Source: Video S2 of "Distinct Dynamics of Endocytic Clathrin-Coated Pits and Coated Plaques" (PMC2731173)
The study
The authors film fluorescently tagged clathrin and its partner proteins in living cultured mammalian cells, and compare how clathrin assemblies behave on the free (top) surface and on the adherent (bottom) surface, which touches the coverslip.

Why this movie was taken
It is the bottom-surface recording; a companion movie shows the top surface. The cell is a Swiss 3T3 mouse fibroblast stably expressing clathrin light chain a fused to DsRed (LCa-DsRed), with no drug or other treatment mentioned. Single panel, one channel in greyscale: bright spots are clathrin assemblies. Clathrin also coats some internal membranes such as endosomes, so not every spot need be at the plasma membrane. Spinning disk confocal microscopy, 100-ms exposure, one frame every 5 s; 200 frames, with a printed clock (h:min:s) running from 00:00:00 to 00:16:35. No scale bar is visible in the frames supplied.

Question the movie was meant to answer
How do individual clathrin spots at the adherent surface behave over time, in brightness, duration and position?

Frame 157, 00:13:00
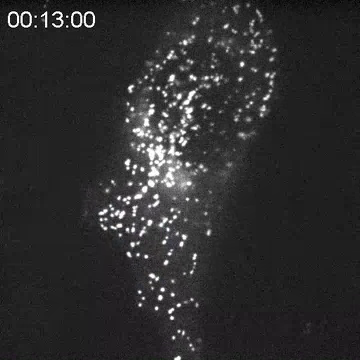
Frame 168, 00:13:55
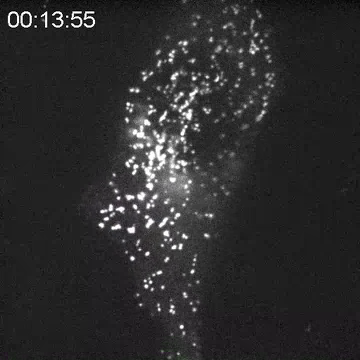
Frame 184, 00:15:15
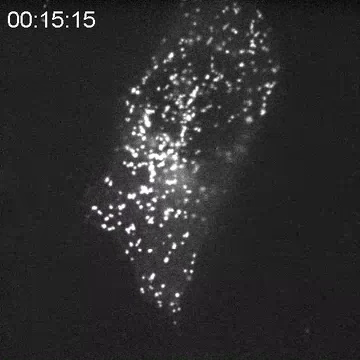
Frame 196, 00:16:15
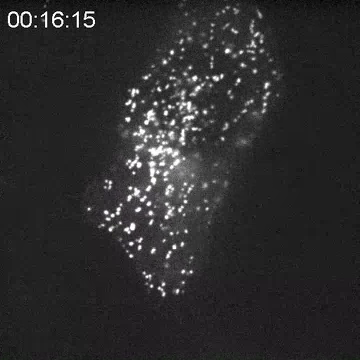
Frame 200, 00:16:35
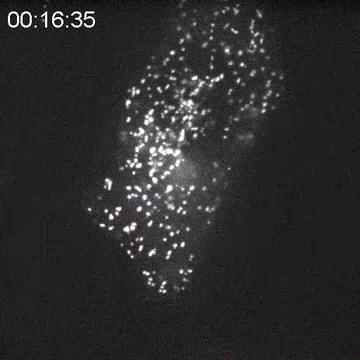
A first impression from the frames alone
One diagonal rod of clathrin holds its place and angle for about four minutes, while other rods in this cell break up within tens of seconds. Seen: a short elongated assembly is present beside the dark zone from about 12:15. It is clear at 13:00-13:15 and stays recognisable, at nearly the same place and slant, in the sampled frames to 15:35, with a slightly shifted, more beaded version to 16:35. The notes describe rods and rows elsewhere as brief and use this to argue against lasting scaffolds; this one does not fit that pattern. Established: elongated clathrin lattices can form along adhesions or other linear templates, and clathrin also marks endosomal tubules. Inference: the cell may hold a linear adherent lattice here, set by a stress fibre or by the edge of the nucleus, since a mobile tubule would be expected to move or fragment sooner. I cannot exclude a row of exchanging coats.

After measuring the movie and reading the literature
Row of clathrin plaques, not one special rod
A slanted clathrin streak beside the dark zone stays in roughly one place for up to about five minutes, but its pieces join and separate and it is nearly even along its length for only about 45 seconds, so it looks like neighbouring ordinary clathrin plaques rather than one lasting rod.

Several tests that could settle this are missing: there is no AP-2, actin, adhesion or endosomal marker and no bleaching, and my chance-alignment test failed its positive control. The conclusion therefore rests on one streak followed closely in one cell.

Clathrin on the adherent surface of Swiss 3T3 cells forms brief pits and longer-lived flat plaques. The first reader saw one slanted rod beside the dark zone that seemed to outlast every other, and proposed a linear adherent lattice. An elongated assembly does occupy this site: a ridge detector follows it over frames 137-194, up to 290 s. Drift, focus and repeated frames do not explain it. But it is not one steady rod. At frames 141-154 it is a Y or zigzag of separate spots, and the frame-148 object is an arm of that group. Brightness along the line stays at least half its median for frames 158-185 and is nearly even only for 175-183, about 45 s. A gap reopens at 187-189 and an upper piece continues alone. It drifts by a few pixels. Its slant is kept within about 15-20 degrees.

Whether it is exceptional depends on the detector. The ridge detector finds three longer tracks outside the drawn box (310, 345, 455 s) and 14 of 2,369 reaching 200 s. The strictest connected-object detector instead makes it second longest of 429, at 125 s. So it is among the most persistent streaks here, but not alone. Of four comparators viewed, one belongs to the longer tracks, and it regroups. In Video S6, one beaded row in another Swiss 3T3 cell is visible by eye through nine untreated minutes, though my continuity score did not confirm it. None was noticed in sampled frames of three other movies.

The best explanation is ordinary: neighbouring plaques overlap or briefly fuse, then part. The paper gives plaque lifetimes of 271+/-141 s, so this duration is average; colliding objects were excluded from its analysis, which may be why rows are not discussed. True fusion versus overlap cannot be decided, because spots are diffraction-limited and clipped. Plasma-membrane identity is inferred.

A hidden straight template could coexist with this and is untested. Published work already describes worm-like plaque-type adhesions, clathrin lattices along collagen fibres, and little overlap of HeLa plaques with stress fibres. A single four-minute lattice is not supported.

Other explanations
(1) One linear flat lattice lasting about four minutes: about 10%. For: at least half-median continuity for 140 s, slant steady in the ridge detector, second-longest strict track. Against: gaps before and after, pieces behaving separately. Untested: half-rod bleaching. 
(2) A hidden linear template (stress fibre, adhesion, matrix fibre, nuclear edge) arranging the coats, an added feature compatible with the best explanation: about 30%. For: restricted line here, and 1 row in S6. Against: no marker; HeLa plaques overlapped little with stress fibres (PMC5511353); chance alignment not excluded. 
(3) Endosomal tubule or coated endosomes: about 15%. For: the dense central clathrin is adjacent and the movie legend says some structures are mobile endosomes. Against: only slow drift. Untested: endosomal marker. 
(4) Drift, focus or compression artefact: <3%.

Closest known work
NEAREST, opened: PMC2731173 (source): same cell type and movie, plaques with the same lifetime. What is left as new: only the description of plaques joining and parting in a row, in 1 streak here and 1 row in S6. 
PMC10920918 (opened, passages): says non-canonical integrin adhesions, which include clathrin plaques, range from puncta to worm-like structures, rings and networks; differs in markers and a far longer time scale. 
PMC5511353 (opened, passages): actin-controlled plaques in HeLa, little overlap with basal stress fibres. 
PMC13522860 (opened, passages; review): clathrin/AP-2 lattices elongated along collagen fibres, elongated clathrin forms in 2D osteoclast cultures; no fibre is shown here. 
PMC10225744, PMC6148028, PMC9576739: abstracts only.

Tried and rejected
(a) Component-based rod tracking: fragments touching rods, but kept and reported because at its strictest threshold the target is second longest, against my reading. (b) Morphological-opening persistence map: too permissive; discarded. (c) First line-scoring run: no output; replaced by a check. (d) Spot-shift null for chance alignment: even the unshifted re-rendering lost the long rods (longest 165 s against 455 s; target kept only at frames 143-152), so its positive control failed and the shifted null proves nothing. (e) S6 continuity score: mostly near zero in a row visible in checks. The fixed window may cover its changing ends, but no working number supports S6. (f) Longest raw tracks in a check included edges of the drawn blue box; removed in a check. (g) The call-17 fit jumps after about frame 195; late positions not used. (h) No rod detector was run on S1, S4, S5 or S6, so absence there is weak.

